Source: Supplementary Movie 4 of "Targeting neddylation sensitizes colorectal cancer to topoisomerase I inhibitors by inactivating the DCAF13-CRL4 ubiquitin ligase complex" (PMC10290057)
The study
TOP1 is a nuclear enzyme that relaxes DNA by briefly cutting one strand. SN38, the active form of irinotecan, traps TOP1 on DNA. The authors combine SN38 with drugs that block neddylation, ubiquitylation or the proteasome, and ask how cells handle trapped TOP1.

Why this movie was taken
It is one of eight films of single TOP1-HaloTag molecules in live cells under different drugs. Here the cells had a 2-h treatment with SN38 plus TAK243, an inhibitor of the ubiquitin-activating enzyme. The paper says HCT116 human colorectal carcinoma cells; the movie legend also mentions U2OS, probably a slip. The signal, shown in yellow-green, is TOP1-HaloTag; spots are treated as single molecules. One panel, inclined-illumination wide-field microscopy, 500 frames about 20 ms apart; the printed clock runs from 0.00 to 9.98 s. No scale bar is given.

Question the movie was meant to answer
How many TOP1 molecules are seen, and how do they move, when SN38 is given with ubiquitin activation blocked?

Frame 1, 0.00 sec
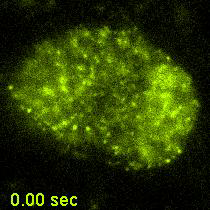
This is the nucleus of a single living colorectal carcinoma cell, made visible by its TOP1-HaloTag. TOP1 normally patrols chromatin, nicks one strand to release the supercoils made by transcription and replication, then reseals it and leaves, usually within a fraction of a second to seconds. SN38 slots into the nicked site and blocks resealing, so the enzyme stays covalently attached to DNA. From other work, cells clear such adducts partly by ubiquitylating TOP1 and sending it to the proteasome; TAK243 stops ubiquitin from being activated, so trapped TOP1 should persist. The movie tests whether more molecules remain, and whether they stay put.

After two hours of both drugs, TOP1 is plentiful and confined almost entirely to the nucleus, where discrete spots, many near the nuclear edge, sit on a dense haze. The compact spots are candidates for chromatin-bound enzyme, since a freely diffusing molecule would smear within a 20-ms exposure; the haze probably mixes mobile and out-of-focus molecules. TOP1 is sparser centrally and concentrated in a broad patch at one end, perhaps a nucleolus or a thicker region; no marker tells which. Crowding there hides individual molecules, and one frame cannot establish trapping or motion.

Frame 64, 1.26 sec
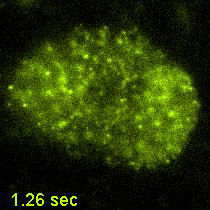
Part of the TOP1 pool is anchored, probably to chromatin, while other molecules come and go. The spot at the nuclear tip opposite the dense patch keeps its place for the full 1.26 s, as do two neighbours in the upper interior. Freely diffusing TOP1 would cross much of a micrometre or more in that time, so these molecules are held, as expected for enzyme covalently trapped by SN38. Normal binding can also last about a second, however, so this is not yet proof of trapping.

Arrivals differ in fate. One molecule in the upper interior is present only from about 0.3 to 1.1 s, while another, in the left half, lights up within a single frame at about 0.7 s and stays. A bright lower-edge spot fades from about 1.0 s and drops suddenly at 1.20 s, yet a weak compact spot remains in its place, so it may have held more than one labelled TOP1; its neighbour faded at about 0.8 s. Losses could mean release, bleaching or drift out of focus; gains could mean fresh binding or movement into focus. The dense patch and sparse centre persist, so this uneven distribution outlasts individual spots. Bleaching may explain the overall dimming of about a sixth; a second is very short for degradation.

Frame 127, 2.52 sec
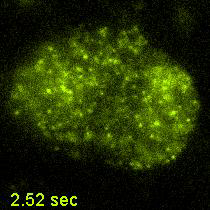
TOP1 now shows a spread of dwell times: a subset stays anchored while other molecules turn over around it. The upper-interior molecule has kept its place since the start, about 2.5 s, and at least three spots toward the dense end of the nucleus hold theirs throughout this interval. Such near-immobility suggests enzyme fixed to chromatin, whose own motion is slight on this scale. SN38 trapping is the likely reason, strengthened but still not proved, since ordinary binding can last seconds.

The tip molecule I called held is gone just after 1.30 s, and a left-interior one lasts until about 2.3 s but not 2.52 s. Abrupt loss fits bleaching or release; ubiquitin-driven destruction would be far slower and should be blocked. Two bright spots near the upper edge are recent: one lasts only from about 2.20 to 2.40 s, while the other appears at about 2.30 s and is still there at 2.52 s, so both could be transient binding or passage through focus. Other arrivals stay: one in the lower-left interior from about 1.7 s, one that joins an existing upper-interior spot at about 2.0 s, and one at the lower-left edge from about 2.1 s. The bent cluster in the left interior persists, perhaps several neighbouring bound molecules.

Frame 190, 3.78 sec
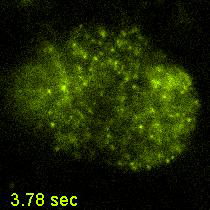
The left-interior cluster now looks like one long-lived TOP1 site with short-lived neighbours, rather than a fixed group as I suggested. By 2.94 s it has reduced to a single compact spot; brighter neighbours appear by 3.16 s and are gone by 3.56 s, while a spot at nearly the same place remains at 3.78 s. Repeated binding in one chromatin neighbourhood is plausible, but molecules moving through focus would look similar.

Other molecules stay anchored: the upper-interior spot approaches 3.8 s, and a spot in the lower part of the denser half holds through the interval with only a slight shift, compatible with slow chromatin motion. A bright neighbour in that half and the far-left edge molecule are lost. A pair flares near the lower-left edge at 3.56 s, and one remains at 3.78 s. The left end becomes smoother and dimmer overall, probably from bleaching or focus change, so these losses cannot be counted as TOP1 release. Long dwelling still fits SN38 trapping without proving it.

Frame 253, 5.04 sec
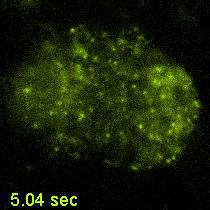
Individual TOP1 molecules continue to leave view while a longer-lived subset stays in place. The left-interior site abruptly loses about half its brightness at about 4.5 s, but a weak compact spot is still there at 5.04 s. One of two or more labelled molecules at the site may have bleached or left, or the site may have slipped partly out of focus. The brighter spot more than a spot-width away from about 4.6 to 4.9 s is a separate, brief visitor. A companion nearby goes at about 4.64 s, and the remaining lower-left edge molecule goes by 4.00 s.

The upper-interior molecule has now lasted about 5 s, and the one in the lower denser half is still in place. Another at the nuclear edge beside the dense patch has held since about 0.7 s, and the lower-left interior one since about 1.7 s. By contrast, a molecule between the sparse centre and the lower edge lasts only from about 4.2 to 4.7 s, and an elongated signal near the left edge keeps its form for about 0.1 s around 4.8 s, perhaps a moving molecule or two neighbours. Overall dimming suggests bleaching, which would shorten apparent dwell times, so SN38 trapping may outlast these spots.

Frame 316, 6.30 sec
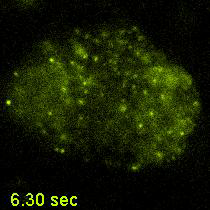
A fall in signal need not mean that TOP1 has left its site. The molecule in the lower denser half dims gradually to about half from 5.9 s, stays compact and in place at 6.08 s, and has largely recovered by 6.30 s. Dye blinking would be abrupt and complete, so chromatin carrying the molecule briefly toward the limit of focus explains this better, and some earlier fading may have the same cause. By contrast, a molecule at the lower edge of the denser half, held since the start, vanishes within one frame at about 5.4 s, as expected if a single dye bleaches or one enzyme departs.

The upper-interior molecule has held for about 6.3 s, so this anchored subset still fits SN38 trapping. A new bright molecule in the sparse centre appears within a frame or two at 5.12 s and keeps its place, becoming dimmer and broader by 6.30 s, perhaps as its chromatin moves out of focus. At the lower-left edge a second molecule joins an anchored one at about 5.3 s and stays, and another arrives in the upper left at about 5.7 s and stays. Turnover continues elsewhere: the bright left-interior spot is gone by 5.24 s, and the upper-edge one by 6.30 s, when a very bright one shows at the left tip, too new to call bound.

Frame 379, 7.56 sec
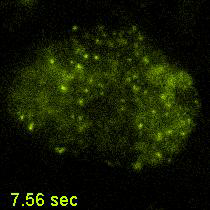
TOP1 continues to divide into short and longer stays, with most arrivals now in the left half of the nucleus. The very bright tip molecule lasts only about 0.1 s. A bright one seen nearby keeps still from about 6.76 to 7.04 s; nothing bridges the gap of nearly 0.4 s between them, so it is probably a different molecule. By contrast, two molecules at the lower-left edge hold from about 7.0 s, and the upper-left arrival has now stayed about 1.8 s, long enough to call bound. Farther along the same edge, a third molecule joins the anchored pair within a frame or two at 6.32 s, keeps its place, and disappears within one frame at 7.56 s. Such on-off steps are what a single molecule should show when it binds and then leaves or bleaches.

The upper-interior molecule has reached about 7.5 s, and a left-interior one brightens in place by 6.72 s and stays, perhaps returning to focus or being joined by another. The sparse-centre molecule regains some brightness by about 6.5 s, then disappears abruptly at about 7.16 s, so its earlier dimming was not departure. The lower-left interior molecule dims but remains faintly in place. This persistence remains compatible with SN38 trapping, but the movie cannot separate the ubiquitin block's contribution.

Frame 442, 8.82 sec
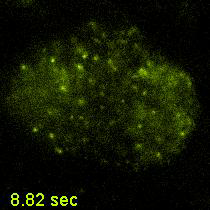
TOP1's anchored subset persists as other molecules come and go beside it. The upper-interior molecule has lasted about 8.8 s, and the upper-left and left-interior ones still hold, the upper-left now for about 3 s. In the denser half, several spots, including one near the nuclear edge, also keep their places, although the edge molecule beside the dense patch goes at about 8.0 s after some 7 s. Such stays fit SN38-trapped enzyme, though this film alone cannot exclude long ordinary binding.

An anchored upper-interior spot broadens and brightens at 7.98 s, then returns nearly to its earlier form by 8.20 s, probably because a second molecule briefly passed or bound beside it.

The two lower-left edge molecules nearest the tip are joined by a third, seen from about 7.9 s and brightest near 8.20 s. All three blur out within about 0.2 s of one another, before 8.40 s. Three independent departures so close together are less likely than that stretch of nuclear edge moving out of focus. The bright group farther along the edge remains until the last frames of this interval. Two spots seen nearby at 8.82 s could be new arrivals or moved molecules. An upper-left edge arrival, present from about 8.4 s, is still there at 8.82 s, too recent to call trapped.

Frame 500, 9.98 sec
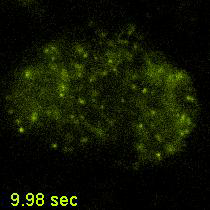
TOP1 ends the movie as it began, as an anchored subset among molecules that turn over faster. The long-lived upper-interior spot loses about half its brightness within one frame at 9.30 s, then stays weakly in place to 9.98 s. A sudden half-drop suggests that two labelled TOP1 molecules shared this site and that one bleached or left. Its closest neighbour toward the centre holds with little change, while another upper-interior spot loses its compact form by 9.20 s. The upper-left molecule disappears within two frames at 9.10 s after about 3.4 s, as one molecule should. In the denser half, two lower spots hold throughout, and one bordering the sparse centre doubles in brightness at about 9.5 s.

A second molecule appears beside the left-interior one by 9.02 s and stays, suggesting neighbouring bound enzymes. An upper-left edge arrival holds from about 8.9 to 9.9 s, then vanishes. A new lower-left edge spot keeps its place from about 9.3 s, then shifts by about a spot-width and doubles in brightness at about 9.55 s, so it may be loosely held, or a second molecule may have arrived beside it.

Stays of many seconds fit SN38-trapped TOP1, with bleaching and focus cutting some short. Whether blocking ubiquitylation leaves more trapped enzyme requires the SN38-only and untreated films.

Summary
TOP1 nicks DNA to release supercoils, then normally reseals the strand and leaves; SN38 blocks resealing and TAK243 should block ubiquitin-dependent clearance. After two hours of both drugs, TOP1 remains almost entirely nuclear, as discrete spots over haze, and unevenly spread, with a sparse centre and a dense patch at one end (0.00 s). A large subset stays anchored, probably to chromatin. Two neighbouring upper-interior sites and a left-interior site are occupied from 0.00 to 9.98 s, and one in the lower denser half from about 0.3 s to the end, dimming by half around 6.1 s, probably as it moved in focus. Other molecules are brief, such as the left-tip molecule, visible for about 0.1 s at 6.3 s, and the upper-left-edge arrival of about 8.9–9.9 s. Some vanish in one or two frames, as single molecules should. Nuclear signal falls by about two-thirds, probably mainly by bleaching. Spots become easier to separate, so the late frames need not mean more binding.

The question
The movie answers partly. Roughly 40–70 TOP1 spots stand out clearly at 0.00 s and 40–50 at 9.98 s; about 110 and 75 are found if faint ones are included. Crowding, out-of-focus signal and incomplete labelling make these minimum counts. Their motion is clearer: nearly half of all clear spot sightings belong to molecules that keep their place for more than 1 s, against about 13% in the untreated film and 49% in the SN38-only film. The untreated film dims less, so bleaching does not explain its shorter stays. Ordinary binding is therefore an unlikely explanation for most long stays here, and trapping by SN38 the likely one. This agrees with earlier work in which camptothecin immobilised most TOP1 molecules and blocking the proteasome prevented their loss without restoring movement (PMC8373905). Adding TAK243 does not visibly change how TOP1 moves. Whether it leaves more TOP1 cannot be judged from one cell per treatment, because the imaged nuclei differ greatly in size and labelling is unknown.

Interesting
First, some anchored sites lose only part of their signal in a sudden step: the lower edge at 1.20 s, the left interior at about 4.5 s and the upper interior at 9.30 s. Several labelled TOP1 molecules may share one unresolved site, perhaps a hotspot of transcription or supercoiling, so spots may undercount molecules. The left-interior site brightens again by 6.72 s, so focus changes may contribute. Confidence is moderate for the steps, low for hotspots; test by step counting with sparser labelling, 3D tracking and an RNA polymerase II marker.

Second, the centre stays TOP1-poor throughout. TOP1 is normally prominent in nucleoli (PMC8095074), and in other work camptothecins drive it out of them, so this may be an emptied nucleolus, or merely thin or out-of-focus nucleus. The sparseness is clear; its identity is a guess. Test with a nucleolar marker, imaging before and after SN38.

Third, several molecules lie at the nuclear margin, including the lower-left edge at 7.56 s. Trapping in peripheral chromatin is possible, but lower haze there may simply make spots easier to see. Three of them blur out together at about 8.2–8.4 s, suggesting that the edge itself moves through focus. Confidence is low; test with a lamin marker and density-corrected 3D maps.

